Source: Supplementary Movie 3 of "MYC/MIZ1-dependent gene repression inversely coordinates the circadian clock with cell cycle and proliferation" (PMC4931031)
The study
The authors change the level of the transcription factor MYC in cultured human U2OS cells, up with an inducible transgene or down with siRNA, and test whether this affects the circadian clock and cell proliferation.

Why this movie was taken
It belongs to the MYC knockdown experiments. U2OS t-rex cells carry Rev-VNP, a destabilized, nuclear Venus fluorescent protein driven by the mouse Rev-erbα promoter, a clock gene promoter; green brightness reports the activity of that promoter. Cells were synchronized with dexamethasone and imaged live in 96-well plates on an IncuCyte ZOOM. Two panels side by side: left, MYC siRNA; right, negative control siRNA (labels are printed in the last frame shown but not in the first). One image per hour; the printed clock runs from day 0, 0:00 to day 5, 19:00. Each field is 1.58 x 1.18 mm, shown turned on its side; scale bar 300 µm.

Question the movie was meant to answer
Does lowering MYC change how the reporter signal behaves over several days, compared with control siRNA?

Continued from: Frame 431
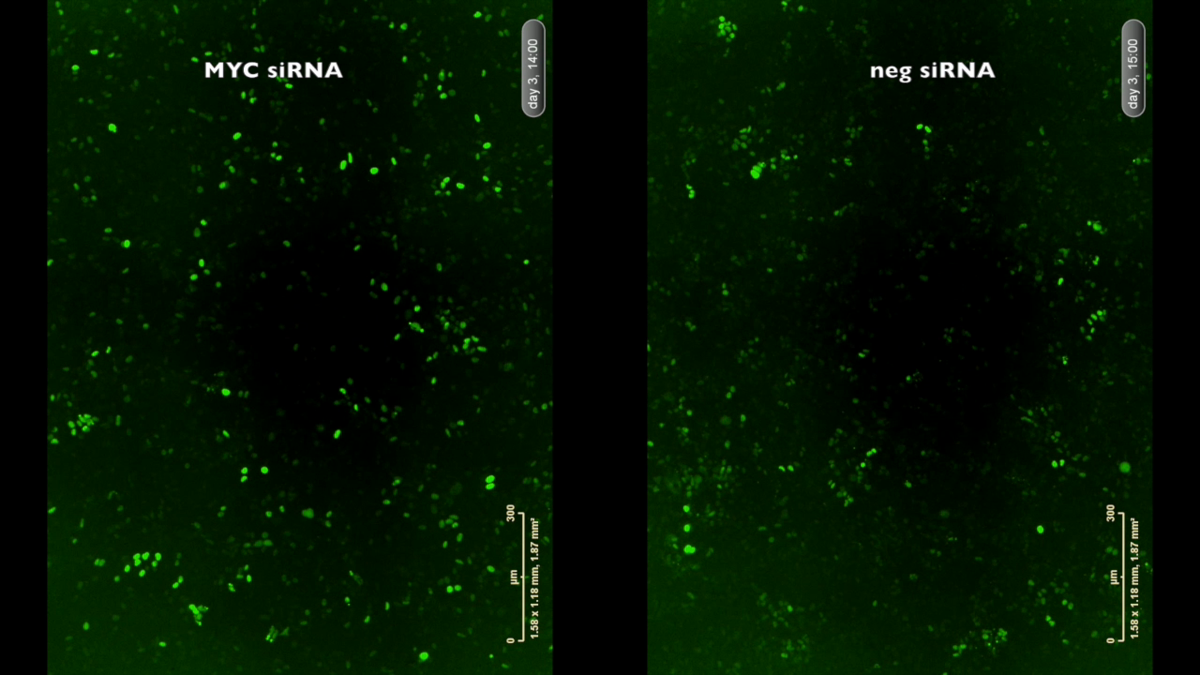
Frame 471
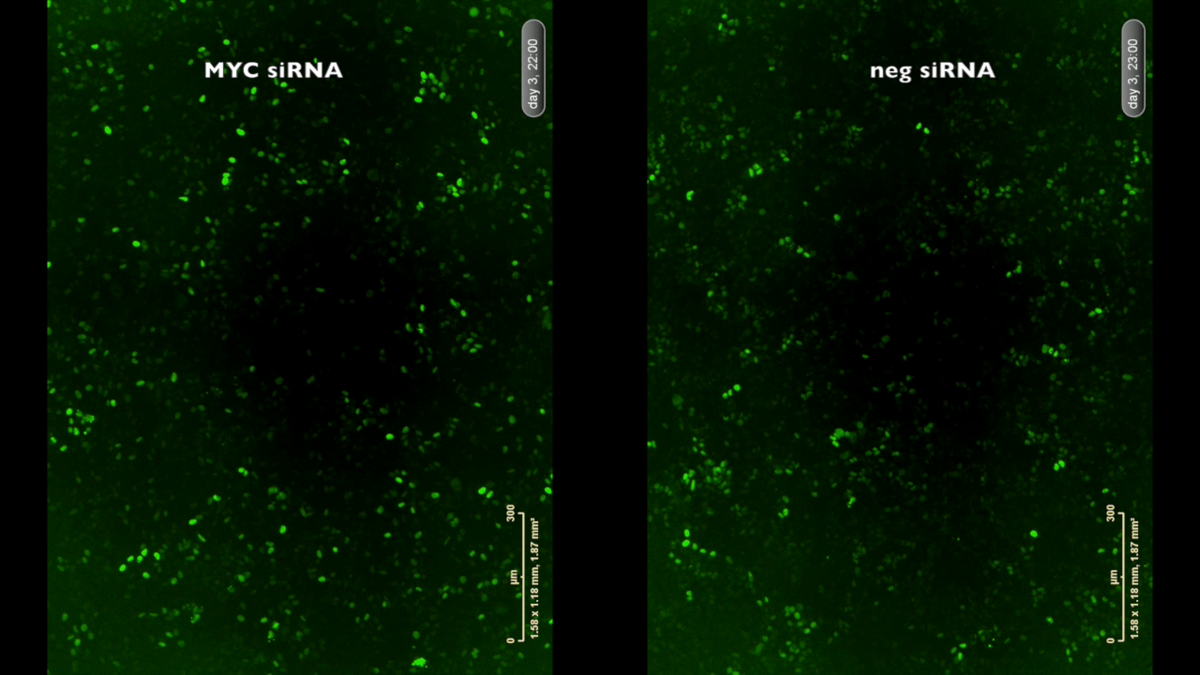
Both clocks now pass their troughs and start a fourth rise in Rev-erbα promoter output, so the daily rhythm outlasts three full cycles, probably as PER–CRY repression lifts and BMAL1–CLOCK reactivates the promoter. Control cells are faintest at about 88–89 h, then re-emerge by 91–92 h and brighten clearly by 95 h, roughly a day after their 66–72 h rise. Knockdown cells stay low to about 90–91 h and show many moderately bright nuclei by 94 h, while several of their outliers have faded. The two turn within about an hour of each other, so no appreciable knockdown lag remains. Neither falls as low as at the previous trough, so more cells, or cells drifting apart in phase, probably fill in the low.

The amplitude gap again looks small on the rise. Whole control colonies of small, crowded nuclei brighten together, so proliferation probably adds to their visible signal, whereas knockdown nuclei remain larger and more spaced.

One bright control cell with two touching nuclei at 92 h becomes a single large, round, diffuse disc at 93 h and shows three nuclei at 94–95 h. This looks like mitosis of a binucleate cell, with Venus filling the rounded cell after nuclear envelope breakdown and an uneven, possibly multipolar division.

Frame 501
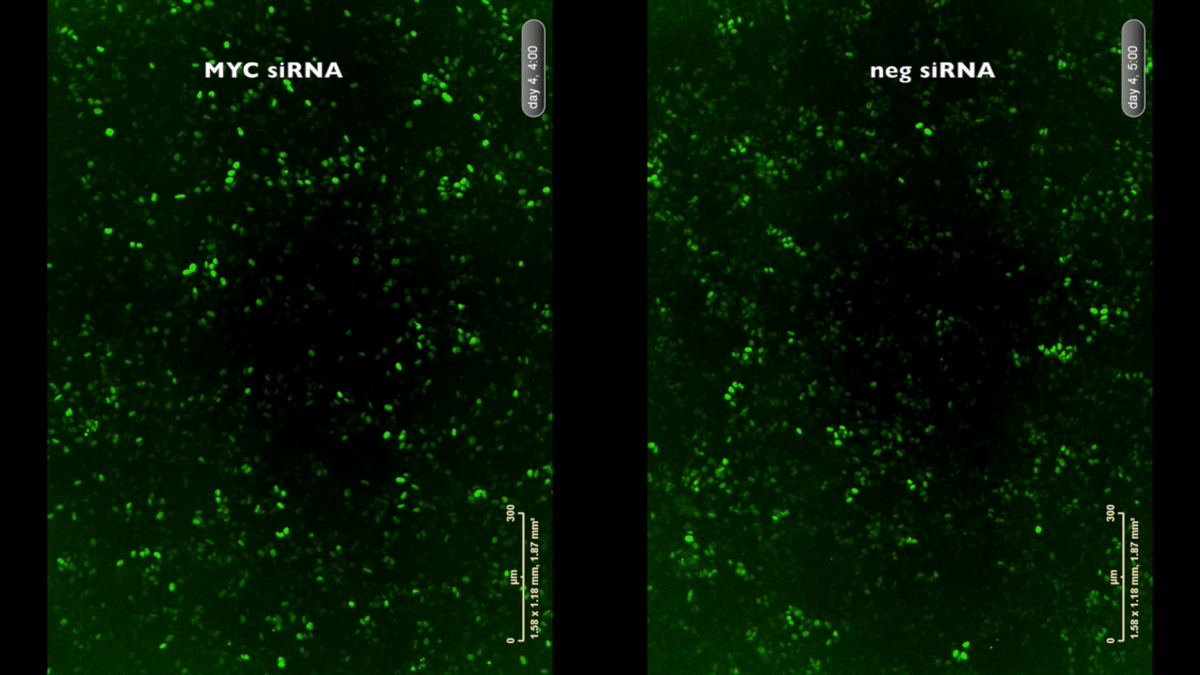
With MYC knocked down, the clocks push Rev-erbα promoter output up to a fourth crest, probably as BMAL1–CLOCK drive nears its maximum. Signal rises from 94 h and flattens around 100 h, about a day after the high output at 76–80 h. Control cells gain at least as much: detectable nuclei rise from about 340 at 94 h to 490 at 101 h, against 400 to 510 in the knockdown, and the control is still climbing at 101 h. The order of the early cycles has therefore gone, with the knockdown reaching its crest first. Individual knockdown nuclei still include more very bright ones, but the field-wide amplitude gap has closed, probably because control cells have multiplied and perhaps because the knockdown is wearing off.

Control colonies keep growing. A row of about four bright nuclei becomes a cluster of roughly eight by 101 h, and a diffuse bright cell beside it at 99 h probably marks mitosis. A bright knockdown group also emerges, but brightening, migration and division cannot be separated there.

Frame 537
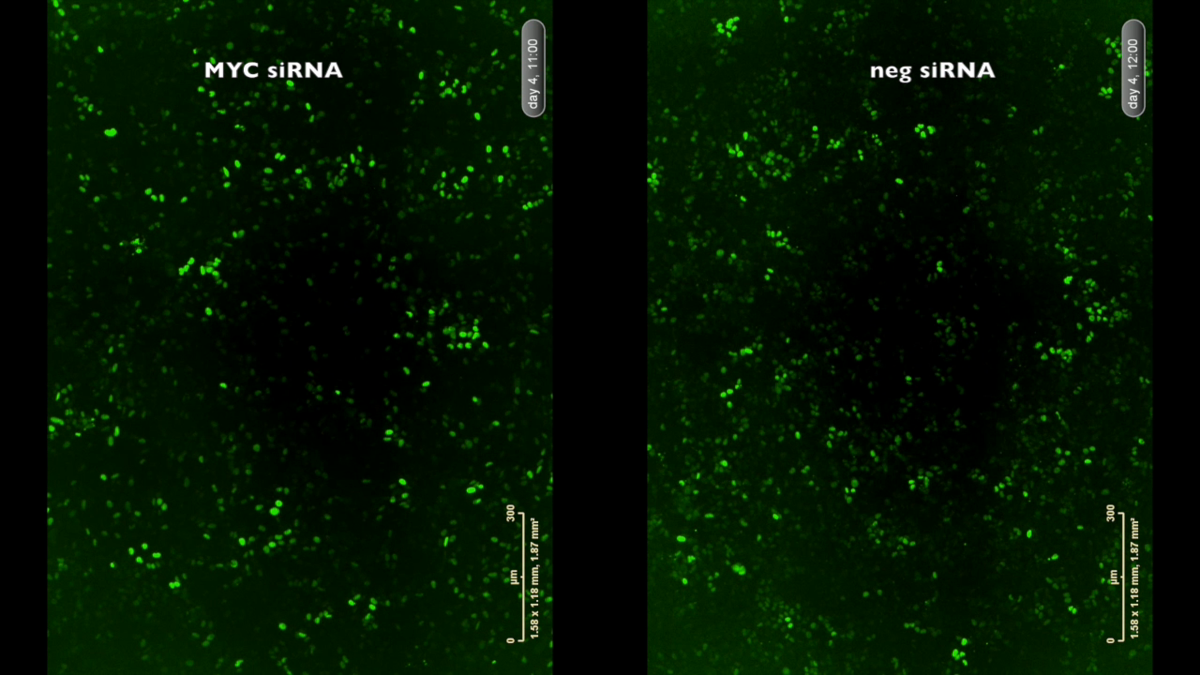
With MYC knocked down, the clocks turn from their fourth crest into decline, about a day after the previous fall at 82–86 h. Rev-erbα promoter output holds near its peak to about 102 h, then ordinary nuclei dim progressively to 107 h. Many around the field centre fade while bright neighbours persist, consistent with PER–CRY repression cutting synthesis as Venus decays. Control cells crest later, at about 102–104 h, and only ease by 108 h, when many remain visible, including in crowded colonies. The control is now 2–3 h behind the knockdown, the opposite of the first two cycles. So there is no fixed knockdown delay; the control rhythm in this field is perhaps slightly longer, or growing density and loss of synchrony between colonies postpone its fall.

Against the trend, one knockdown group goes from about 13 to 19 bright nuclei, probably through brightening and gathering as well as any division. Elsewhere, a compact bright knockdown pair gives way by 106–107 h to a stretched nucleus and then several smaller bodies, more like fragmentation during death than division.

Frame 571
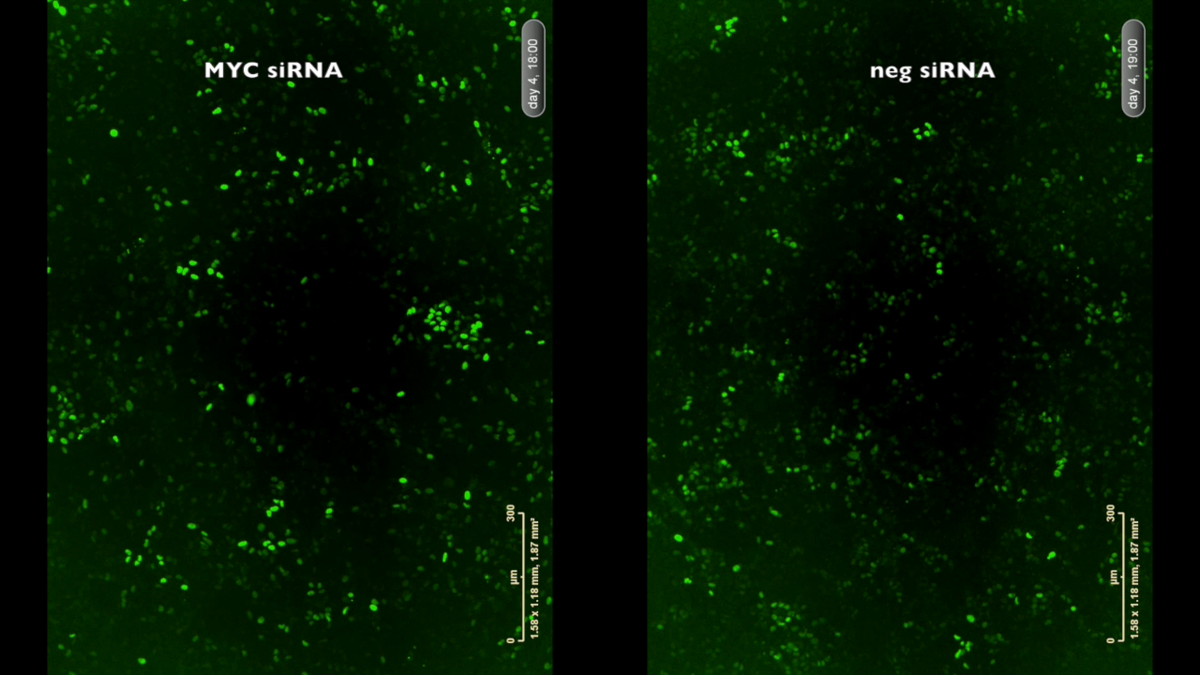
Both populations' clocks now bring Rev-erbα promoter output down to the low after the fourth crest, about a day after the 88–91 h troughs, as expected if PER–CRY repression again holds the promoter down while Venus decays. Knockdown nuclei around the field centre are mostly near background by 110–114 h. Control cells, which had barely eased at 108 h, fade most visibly between about 108 and 112 h, including many bright nuclei in colonies at the field's edge, so their fall trails by 2–3 h although both fields end the interval low. This low is shallow: about 400 nuclei stay detectable in each field, and signal is well above that at earlier troughs. Cell number has probably risen, and colonies have drifted apart in phase in both fields. I see no coordinated recovery yet.

One knockdown group runs against the population, rising from about 19 to 27 bright nuclei in 7 h and peaking near 113 h, just as its neighbours reach their low. Dim members brightening together explains this better than division; relatives sharing an altered clock phase could account for it. Elsewhere after knockdown, a ragged bright cluster dwindles to tiny specks, more consistent with fragmentation and death than with clock-driven dimming.

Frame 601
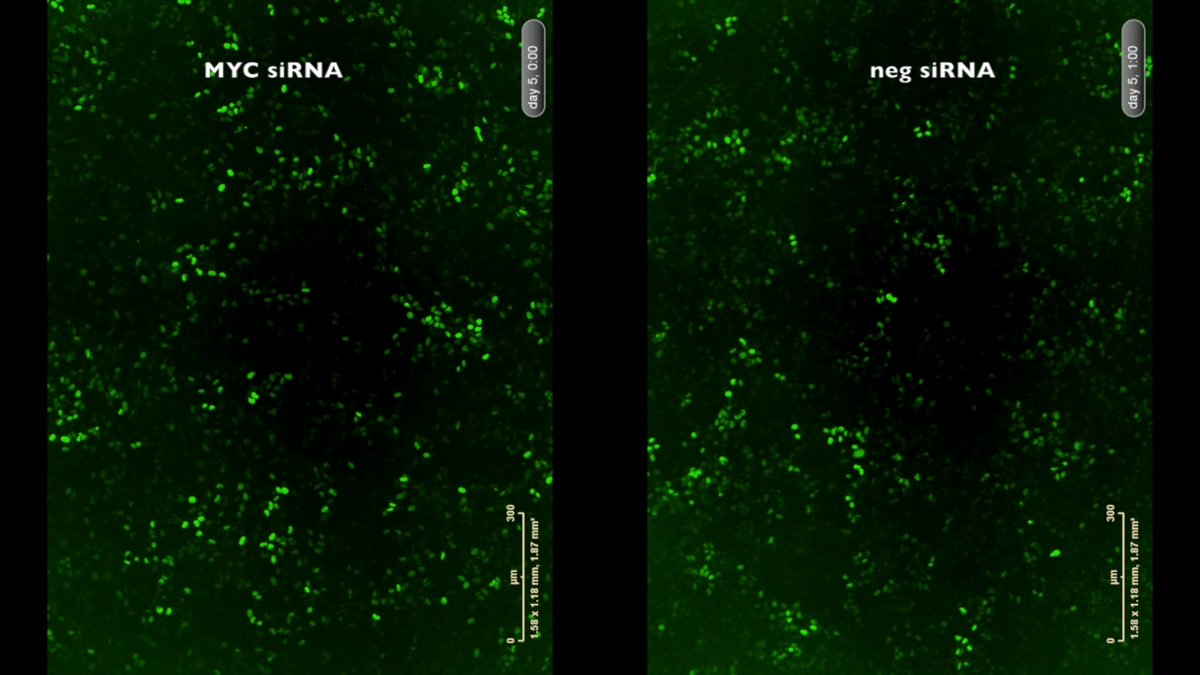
Both populations' clocks leave the low after the fourth crest and begin a fifth rise in Rev-erbα promoter output, about a day after the 91–95 h rise, so rhythmicity persists into day 5. BMAL1–CLOCK is probably regaining the promoter as PER–CRY repression lifts. Knockdown nuclei change little until about 116 h, emerge more clearly by 118 h and are widely brighter at 120 h. Control cells follow: their field-wide signal barely moves until about 119 h and then climbs, so the control is 2–3 h behind, as it was in the fourth crest and fall. Its rise is patchy, with several colonies brightening strongly from 119 to 121 h while many surrounding nuclei stay faint. Related cells sharing phase or transgene level could explain this, as could weaker synchrony between colonies.

The large bright knockdown group now fades and loosens as its neighbours rise. Its opposite course supports the altered phase I suggested, although spreading and silencing remain possible. In the control near the field centre, two touching nuclei present by 115–116 h brighten sharply into a bright pair, so that pair reflects reporter output and not a division seen here.

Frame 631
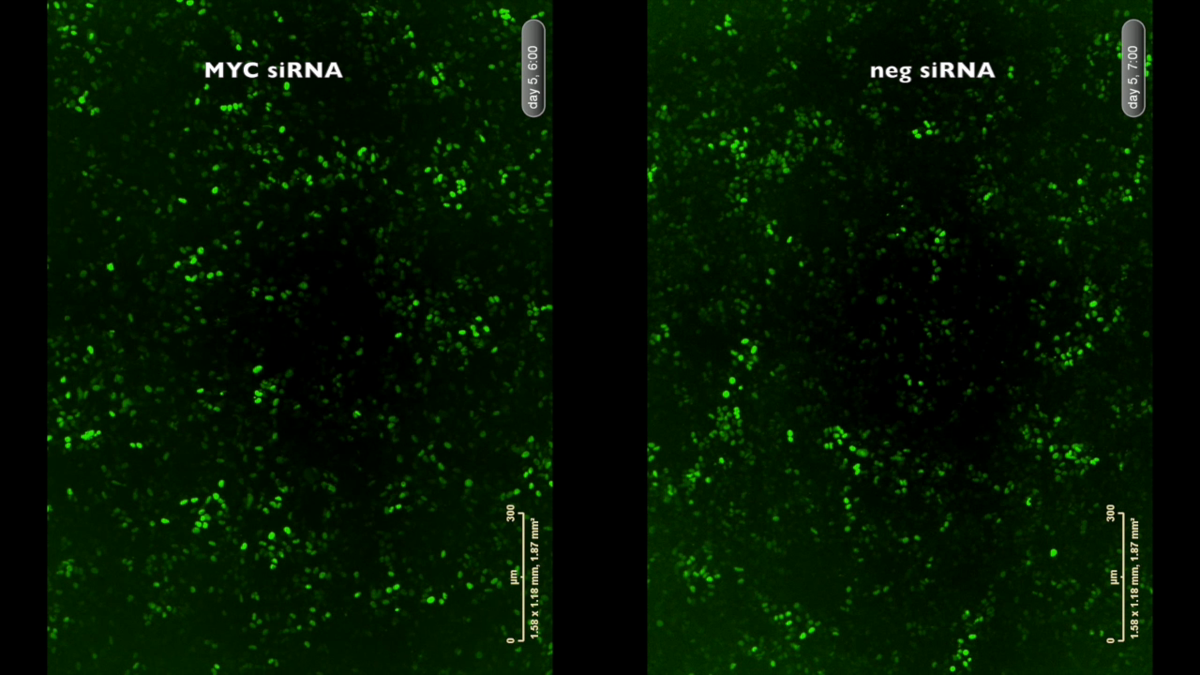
With MYC knocked down, the population nears its fifth crest of Rev-erbα promoter output, about a day after the 100–102 h peak. Signal gains only slightly from 120 to 126 h, as expected if BMAL1–CLOCK drive is being balanced by returning PER–CRY repression and Venus decay. Control cells are still gaining: faint nuclei emerge across the field centre and crowded colonies beside it brighten, so that by 127 h the control has caught up and the two fields match in both total signal and number of very bright nuclei. Fading siRNA, damping, and growing control colonies could all contribute to the lost amplitude gap.

The large knockdown group keeps running against its neighbours, fading to 126 h, which fits an altered phase or dispersal. In the control near the field centre, one member of a bright cluster swells at 123 h, rounds up and moves off by 124 h, and breaks into faint specks by 126–127 h, probably dying. Its neighbour stays compact and bright to 126 h and then turns into a large, rounder, diffuse body at 127 h, as when Venus spreads through a cell entering mitosis.

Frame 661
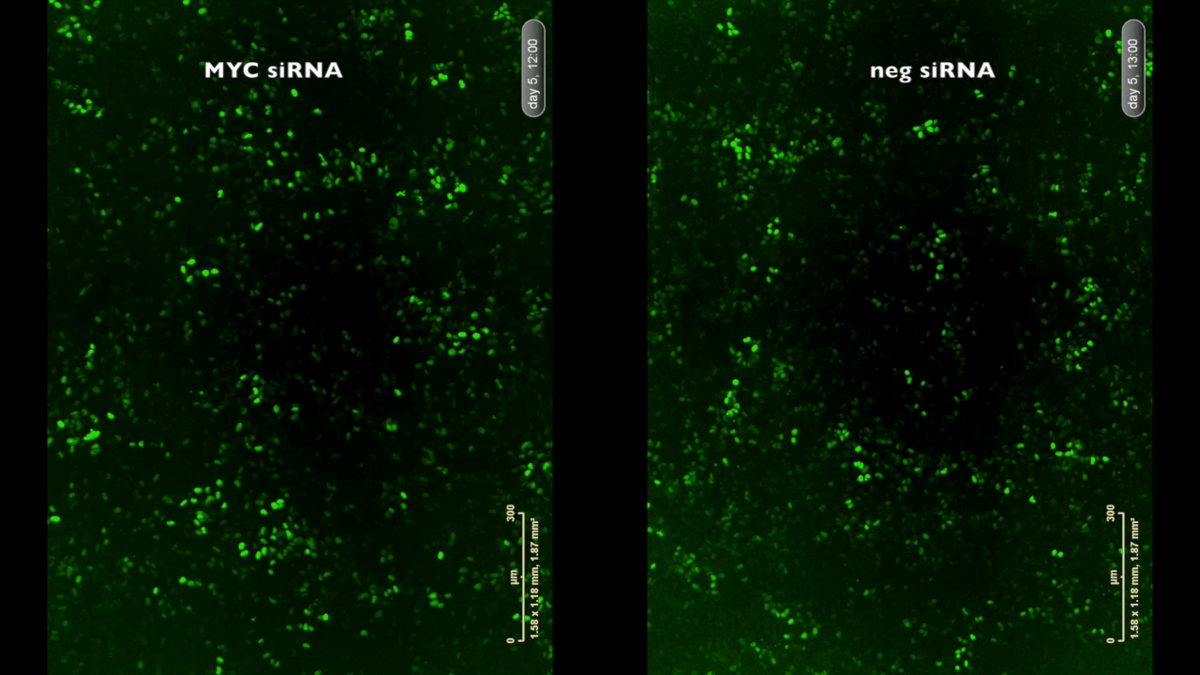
With MYC knocked down, the clocks hold Rev-erbα promoter output near its fifth crest. Detectable nuclei stay at about 500–560 from 126 to 132 h, peaking around 128–129 h, and more faint ones become visible around the field centre, though some bright groups dim. BMAL1–CLOCK drive probably still balances PER–CRY repression and Venus decay, with decline only just starting. Control cells crest together with them, at about 128–130 h and at the same field-wide level, and begin to ease by 133 h. Timing within the control is uneven: crowded colonies beside the field centre dim gradually while several central nuclei still brighten. This crest shows neither a knockdown lag nor an amplitude gap.

The control cell near the field centre that turned diffuse at 127 h stays a round disc until about 131 h and then gives way, by 132–133 h, to a close group of two or three small nuclei in its place. Venus filling a rounded cell and then re-entering daughter nuclei indicates mitosis, but about five hours is long for it, so this division was probably delayed.

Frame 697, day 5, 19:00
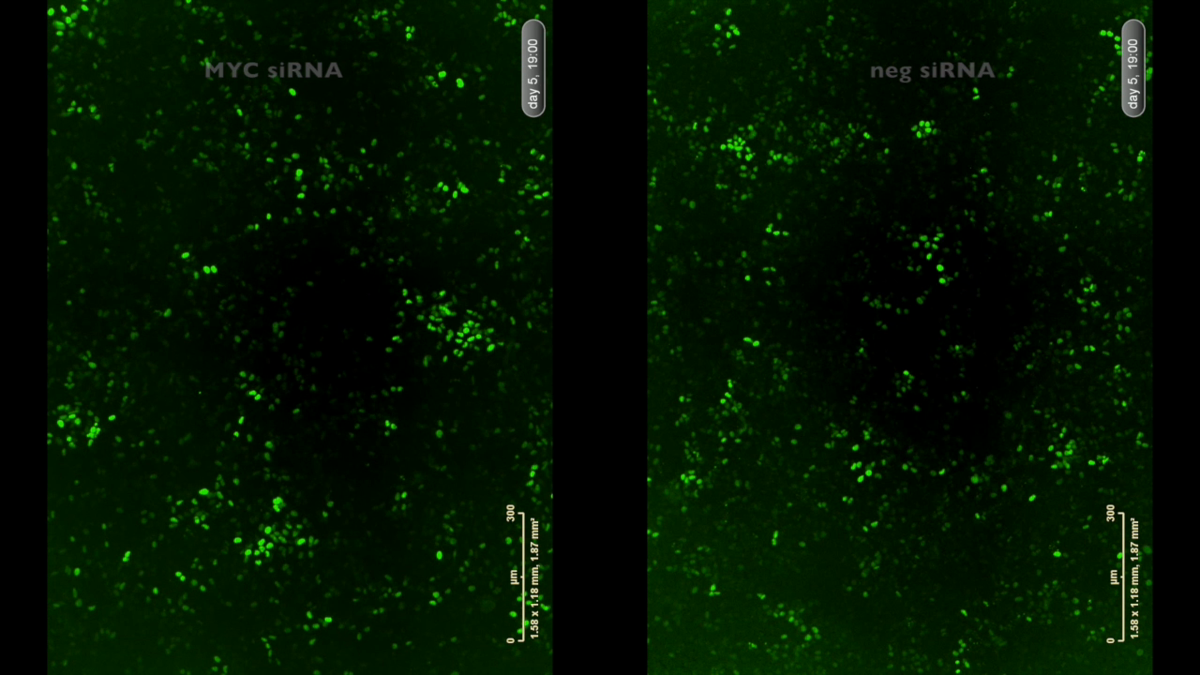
With MYC knocked down, the population leaves its fifth crest about a day after its previous fall. Ordinary nuclei around the field centre dim gradually from 132 to 139 h while many bright neighbours persist, so PER–CRY repression is probably cutting Venus synthesis again. Control cells fade in step, in a patchy way, with several central nuclei staying bright. No knockdown lag is visible in this fall.

One knockdown group beside the centre does the opposite, rising from about 20 to more than 30 bright nuclei, mostly between 133 and 138 h. It is the group that was bright near 113 h and faded by 127 h. A return after about a day supports a colony cycling nearly opposite to its neighbours, making silencing or dispersal alone unlikely explanations for its earlier fading.

Over the whole movie, both conditions stay rhythmic; the clearest knockdown difference is stronger Rev-erbα promoter output in the first two cycles, in one field per condition.

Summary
U2OS cells run a transcriptional feedback clock: in other work, BMAL1–CLOCK activates Rev-erbα, Per and Cry, and PER–CRY then represses that activation. Because Rev-VNP decays fast, nuclear brightness follows recent Rev-erbα promoter activity. After dexamethasone, both populations faded to a low at about 14 h, then cycled roughly daily for five crests. MYC-knockdown output crested near 27, 52, 77, 101 and 129 h; control output near 25, 50, 77, 103 and 129 h. Control cells led by about 2 h in the first two cycles, the fields matched in the third, and the control trailed by 2–3 h around the fourth crest and the rise after it. Each trough was shallower than the one before, probably because cells multiplied and regions of each field drifted apart in phase.

Detectable nuclei at each crest stayed near 500–560 with MYC knocked down, but climbed from about 190 to 540 in the control. Control cells divided into crowded colonies of small nuclei, which probably explains much of that gain, whereas knockdown nuclei were larger and more spaced, consistent with slower proliferation. Bright outliers persisted throughout, probably through inherited differences in transgene expression. Single cells divided in the control, and fragmented or vanished in both fields.

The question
Partly. With MYC knocked down, Rev-erbα promoter output rose about 3.5 times as far as in the control in the first cycle and a little over twice as far in the second. By the third cycle the field-wide rises were equal, and by 127–139 h the fields matched. Both remain rhythmic, so the knockdown did not stop cycling; normal MYC may limit its amplitude. There is no fixed lag, because the order of the two fields reversed.

Companion movies of the study point the same way: induced normal MYC flattened the rhythm and left output near 80 h less than half that of uninduced cells, whereas the V393D version left cycling largely intact. The corresponding mouse mutation, V394D, abolishes MIZ1 binding (PMC7336312), so MYC could act by blocking MIZ1, which supports BMAL1 and CLOCK expression (PMC8305799). But the uninduced fields of those two movies also differ in their first rise by about fourfold, as much as the two siRNA fields here. One field per condition, unequal starting signal, changing cell number and no shown MYC measurement therefore prevent a firm conclusion.

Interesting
First, a knockdown group beside the field centre was bright at 113 h, lowest near 127 h and bright again at 138–139 h, nearly opposite to its neighbours. Related cells may inherit an altered clock phase. I am confident of the pattern, less of its cause. Lineage tracking with single-cell traces and a second, Bmal1-driven reporter would test it.

Second, from the second crest on, knockdown nuclei were roughly 10–25% larger than control nuclei of similar brightness, and more widely spaced; at the first crest they were similar in size. Low crowding, a cell-cycle delay or polyploidy could explain this. A constitutive nuclear marker, DNA-content measurement and density-matched cultures would separate these.

Third, the amplitude gap closed and the phase order reversed while timing became uneven between regions of both fields. Fading siRNA, growing control density, a slightly different period or lost synchrony could contribute. I am fairly sure of the trend. Measuring MYC daily, tracing single cells, varying density and giving a second dexamethasone pulse would distinguish them.

